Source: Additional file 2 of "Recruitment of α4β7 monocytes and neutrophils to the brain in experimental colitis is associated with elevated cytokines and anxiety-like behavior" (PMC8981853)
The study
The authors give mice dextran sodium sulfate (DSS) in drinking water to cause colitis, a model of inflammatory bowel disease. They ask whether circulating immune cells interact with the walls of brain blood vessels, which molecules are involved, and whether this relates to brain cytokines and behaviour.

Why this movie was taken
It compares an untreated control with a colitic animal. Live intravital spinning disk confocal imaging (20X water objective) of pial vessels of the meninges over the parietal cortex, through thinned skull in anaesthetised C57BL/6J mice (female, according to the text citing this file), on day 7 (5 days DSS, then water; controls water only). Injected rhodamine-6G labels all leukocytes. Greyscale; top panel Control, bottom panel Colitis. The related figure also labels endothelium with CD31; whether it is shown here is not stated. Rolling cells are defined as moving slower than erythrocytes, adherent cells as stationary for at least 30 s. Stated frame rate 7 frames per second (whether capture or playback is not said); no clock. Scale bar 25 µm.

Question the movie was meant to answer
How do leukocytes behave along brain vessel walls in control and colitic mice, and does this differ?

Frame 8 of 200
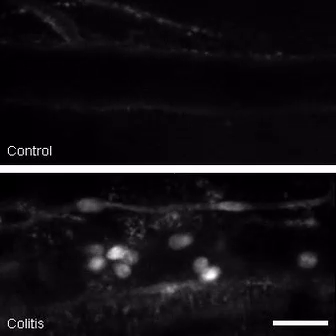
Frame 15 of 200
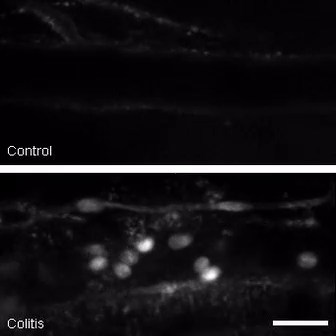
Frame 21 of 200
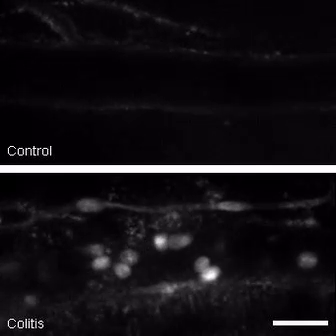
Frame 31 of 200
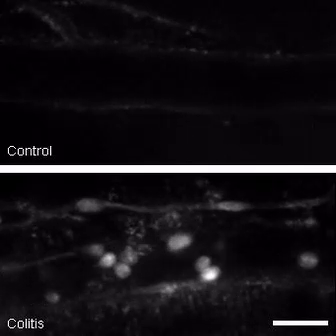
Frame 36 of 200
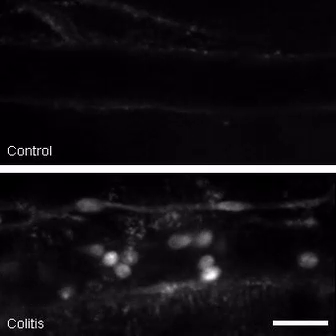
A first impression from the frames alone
Two rollers use the same lane and repeat the same dim-bright sequence. Seen: the first roller (about frames 15-69) and the formerly slow bright leukocyte (about frames 44-109) follow tracks that nearly superimpose. Both brighten beside the granular patch, merge with and pass the elongated cell, are bright just beyond it (frames 39-41 and 74), dim over the next stretch (frames 50-54 and 80-91), and brighten again near the edge (frames 63-69 and 103-109). Inference: the signal reads out a fixed wall relief, such as endothelial bulges or a curved wall relative to the focal plane, and both cells stay on it. A repeated lane could reflect local adhesion-molecule display, wall topography or simply streamlines. The notes treated each dimming as a separate focus event and did not report the match.

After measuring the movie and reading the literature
Two rolling white cells retrace one path
In one inflamed mouse's brain-surface vessel, two white blood cells rolled along the same narrow path seconds apart, pausing and dimming at the same stuck cell and brightening again beyond it, probably because the stuck cell and the shape of the wall carried both in and out of focus, though no depth images exist to prove this.

The decisive test, depth imaging, does not exist for this movie. What follows is what a flat film can show.

The paper counts rolling leukocytes. The question here is whether two of them took the same route and changed brightness at the same places. Both did (2 of 2 in the upper lane of one vessel). They stay within 0.8 µm on average, far less than a cell width, and an automatic tracker given no path put all four long rollers into two narrow lanes. Brightness (r about 0.9) and speed match better by position than under any shift. The film is steady.

The claim needs trimming. Beyond the held cell, brightness alone no longer beats the shifted null. In one stretch the first cell is twice as bright as the second, and their dimmest points lie about 16 µm apart.

The strongest cycle sits at a visible stuck leukocyte. Both rollers slow bright against it, pass it dim, and brighten 9-18 µm beyond. Removing the stuck cell's own image leaves the same course. Lifting out of the focal section would explain this, but that is inferred.

I tested whether other stuck cells do the same. In this movie 4 of 4 rollers slow against an isolated one and then speed up; signal dips and recovers in 3 of 4. At a touching pair neither of two rollers dims beyond, and in Additional file 3 the one head-on passage shows neither stall nor dip. Across all seven passages the counts are 5 and 3. It may hold in this vessel; it is not a rule.

The later fade is shared by the first roller and one in the other lane, 13 µm away (r=0.82), so wall tilt or optics is as likely as anything in the lane. The lane itself is weak evidence for local adhesion molecules, because the first roller passed through the second's position at frame 5 and steady flow would then carry both alike. The shared undulation leaves room for wall shape or adhesion; neither was tested.

Other movies give little support. One pair in Additional file 3 shares a path, with looser brightness. Neutrophils in Additional file 4 mostly spread over the wall, and their edge cluster is within chance.

The paper and its supplement text report only counts. The nearest opened paper concerns shared exit sites. The result is a real but small observation, with a mainly ordinary likely cause.

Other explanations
1. Local adhesion-molecule display sets lane and pauses (about 15%). For: A/B speed match r=0.87 beyond x=200; 4 of 4 rollers in two lanes. Against: shared starting points already predict shared paths; 16 of 21 neutrophils in Additional file 4 spread over the wall. Not tested: no molecule is labelled in this movie.
2. Endothelial bulges alone, the first reader's idea (about 12%). For: shared 5 px undulation, re-brightening at the far right. Against: the deepest cycle coincides with a visible leukocyte; later minima are 16 µm apart. Not tested: no wall image in depth.
3. Uneven illumination or field flatness (about 8%). For: A and C share a trend; in Additional file 4 most rollers fade to the right. Against: A and B differ twofold at the same pixels near x=248, and both recover at the far right.
4. Tracking, clipping or subtraction artefact (under 3%). B clips at 255 around frames 39-55 and cells overlap at the held cell, but raw values past it agree (107/104) and template subtraction gives the same course.
5. Chance (about 2-4%). Four uniform rollers make two pairs within 4 px in 3.4% of simulations; not a fair test, since starting places were shared.

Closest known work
Nearest paper opened: PMC9715433, T and B cells repeatedly crossing lymph-node venule walls at shared hot spots. Same: successive cells reuse one site. Different: transmigration over hours in 3D, not rolling. What is left as new: two rollers with matching path, speed and coarse brightness, centred on a held leukocyte.
PMC8230032 (passages opened): review of neutrophil tethers; cites Kunkel 1998 on primary and secondary capture in vivo. Same: rolling mechanics. Different: nothing found on repeated lanes.
PMC4928115 (abstract only): tether breakage gives forward jumps in vitro; could also explain stall-and-leap, but not why two cells do it at one place.
PMC11351379 (abstract only): heterogeneous endothelial activation in septic lung; no tracks.
From memory, untested: place-dependent rolling speed and flow disturbance by adherent leukocytes are long-standing topics, largely outside the open subset searched. Ten searches found no matched roller profiles.

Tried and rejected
Rejected: drift, duplicated frames, bleaching; motion smear as full cause (summed signal falls up to 3.6-fold); tracker jumping as cause of the stall and leap. Not used: ring-to-core blur ratio, unreliable on overlap and not consistently raised at dim points, so it does not independently confirm defocus. Fast streaks as streamlines: only 15, too sparse. C and D speeds agree weakly (r=0.36) though brightness agrees (r=0.96). Edge lane in Additional file 4: withdrawn as a repeat. Speeds in µm/s not relied on, as 7 fps may be playback.

